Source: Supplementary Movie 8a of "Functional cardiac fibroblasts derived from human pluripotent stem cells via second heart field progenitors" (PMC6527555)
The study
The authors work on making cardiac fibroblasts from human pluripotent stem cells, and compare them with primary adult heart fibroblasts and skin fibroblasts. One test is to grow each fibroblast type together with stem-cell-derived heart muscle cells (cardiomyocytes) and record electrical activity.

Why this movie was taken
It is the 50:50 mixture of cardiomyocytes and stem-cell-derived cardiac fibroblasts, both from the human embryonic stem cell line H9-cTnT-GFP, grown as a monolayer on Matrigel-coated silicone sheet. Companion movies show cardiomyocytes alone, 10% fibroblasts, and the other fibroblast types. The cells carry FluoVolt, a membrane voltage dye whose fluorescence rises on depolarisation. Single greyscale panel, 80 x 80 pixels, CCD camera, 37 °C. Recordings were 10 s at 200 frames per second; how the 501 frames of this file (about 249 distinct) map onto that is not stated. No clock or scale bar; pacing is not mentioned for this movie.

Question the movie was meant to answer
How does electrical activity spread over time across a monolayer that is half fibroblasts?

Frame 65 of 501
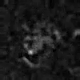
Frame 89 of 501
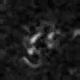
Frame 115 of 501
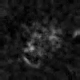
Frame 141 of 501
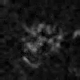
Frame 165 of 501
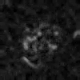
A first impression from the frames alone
The lower group looks like two adjacent sites with different rhythms, perhaps in a 4:3 relation. The notes treat the lower group as one unit. In the close-ups it looks like two places. The lowermost focus, nearest the strip, is bright around frames 65-89, 191-219, 329-343 and 457-472, roughly 125-135 frames apart. A second site slightly above and inward is bright around frames 115, 286-301, 386-401 and 479-486, roughly in step with the oblique band (about 97 frames). Three intervals of the slow site then span about four band cycles. This would explain why the lower focus preceded the band in rounds 2 and 6 but followed it in round 3. Inference: either an intermittently blocked connection that follows the band only at some beats, as in 4:3 conduction block, or a separate slow pacemaker. Fibroblast loading of a narrow junction could produce such block. The slow site completes only about four cycles, and the two sites sit only a few pixels apart, so the separation is moderate evidence.

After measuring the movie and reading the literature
Neighbouring heart-cell patches keep different, steady beats
In one sheet that is half heart muscle cells and half fibroblasts, two spots about five pixels apart fire at different, fairly steady rates, and one companion sheet with adult heart fibroblasts also splits into neighbouring patches with their own rates, as loosely connected pacemakers or small circuits would.

First, what could not be tested: whether L is a pacemaker or a small reentrant path, and whether fibroblasts cause the separation. Only one 50% stem-cell-fibroblast recording is supplied, and L beats only four times in it.

What is seen: the lower bright group is two places. The lowermost spot (L) lies about five pixels from its neighbour (B); the brightest pixel alternates mainly between the two, and decomposition with three or four parts separates them. The nearby strip creeps slowly one way, so sheet motion does not explain the alternation.

L rises at about frames 60, 187, 315 and 446; the oblique band every 95-100 frames, and B about every 96. L and B correlate at 0.16, while B follows the band with r=0.80. No phase-scrambled copy of the band, of 2000, reached a mean interval near L's; 6.7% of copies of B did, but none with L's regularity. The average ratio, about 0.75, agrees with the reader's "4:3", on three intervals.

Conduction block fits less well. Wenckebach block predicts growing delays, then a pause. L's intervals are nearly equal (127, 128, 131), its lag to the band drifts steadily, and on 2 of 4 beats it rises before the band. A weakly coupled separate rhythm would do this. Small bumps in L when B peaks may be bleed or partial responses.

L is the slow extreme of a wider pattern. Of 17 sampled sites, 10 beat with variation of 3.5% or less, against a mean of 0.8 and maximum of 4 in 400 scrambled sets; the other 7 did not pass, partly from missed beats. Controls with pure cardiomyocytes, 10% stem-cell fibroblasts and 50% skin fibroblasts each keep one beat count throughout. The 50% adult-heart-fibroblast movie splits into domains of 0.74, 0.83 and 1.09 s, with a step from 12 to 9 beats across one pixel. Its slow domain has no long pause and no preferred phase in the fast cycle, though with only 8 beats.

The paper reports fibrillatory conduction in 6/6 such cultures and plots one line of one, but gives no local rhythms in what I read. The nearest paper opened reports fibroblast-related fragmentation and block in rat sheets (PMC6438583); loosely coupled regional automaticity (PMC4452796) and parasystolic patterns (PMC12900431) are also known. What is left is a new case of a known kind.

Committed view: two rhythms 92%; separate weakly coupled rhythm rather than 4:3 block 70%. Next step: local rate maps from the raw recordings.

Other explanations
1. 4:3 (Wenckebach-type) block from band or B into L. For: mean ratio about 0.75; the drift returns to its start after three L beats; 8b gives 0.766. Against: no long pause, L precedes the band on 2 of 4 beats, lag increments do not shrink; 8b shows no 3-fold phase clustering (p about 0.45, n=8). Decisive test not possible: only one 4:3 group was recorded in 8a. About 13%.
2. L is a crossing point of wandering wavelets. For: the paper classes the culture as fibrillatory; 7 of 17 sites fail the regularity cut; a check traces are irregular in places. Against: L and 9 of the 16 other sites are more regular than their spectra predict. About 12%. Stable reentry hidden behind a regular L is not excluded.
3. One site displaced by sheet motion. For: the strip creeps upward, 61.9 to 59.4 rows. Against: the creep is one-way and slow, with 0.31 px faster fluctuation, while the bright spot alternates. About 3%.
4. Noise, filtering or compression. Against: L reaches about 170-200 grey levels, background SD 6. The same measure gives full agreement and median 4-px r of 0.96-1.00 in 8c, 6 and 7a, against 0.34 in 8a. About 2%.

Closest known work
Nearest opened: PMC6438583 (selected passages): neonatal rat cardiomyocytes with 20-88% fibroblasts; branching networks, uni- and bidirectional blocks at high fibroblast fraction. Same: fragmentation and block in mixed sheets. Differs: rat, electrode-stimulated, calcium dye; no neighbouring islands with different free-running rates in the passages read. Left as new: the case itself, adjacent steady rates in spontaneously active human co-cultures.
PMC6527555 (source; passages and Fig. 10): same recording, called fibrillatory; no local rates.
PMC4452796 (opened, passages): rat monolayers on PDMS; more activation sites attributed to low coupling and regional automaticity. Differs: no fibroblast dose, no paired local rates in passages read.
PMC12900431 (opened, passages): hiPSC-CM spheroids under periodic stimulation, N:M locking, modulated parasystole model. Same concept; differs: imposed stimulus, no fibroblast sheet.
PMC4632504 (opened, passages): fibroblast fraction lowers beat frequency; impedance, no separate sites mapped.
PMC4935945 (abstract opening only): dynamical Wenckebach block at heterogeneities.
PMC13727422 (abstract opening only): hiPSC atrial cardiomyocytes with human atrial fibroblasts at 90/10 or 70/30.

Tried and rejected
Plain spectral peak map: low site 118-125 against 91-95 frames around it, but 501 frames only just resolve these, so I used beat times. Two-component NMF merged L and B. Extra L bumps depend on the template. Lagged correlation finds distant pixels matching L up to r=0.79 (33,31), but their peak times (32, 136, 281, 383) are not L's intervals, so four-cycle correlations do not show a shared source. Site (43,29), onsets 93, 214, 318, 423, does not share L's beats. A 40% prominence threshold misses weak beats, so the count that 8 of 15 neighbouring pairs differ is only approximate and I no longer rest the claim on it. I had suggested weak 3:4 locking in 8b; the phase test does not support it. Could not run: a long recording of 8a, replicate 50% hPSC-CF sheets, phase-reset by pacing, motion block, Movie 7c. 8b was sampled every fourth frame (20 ms).

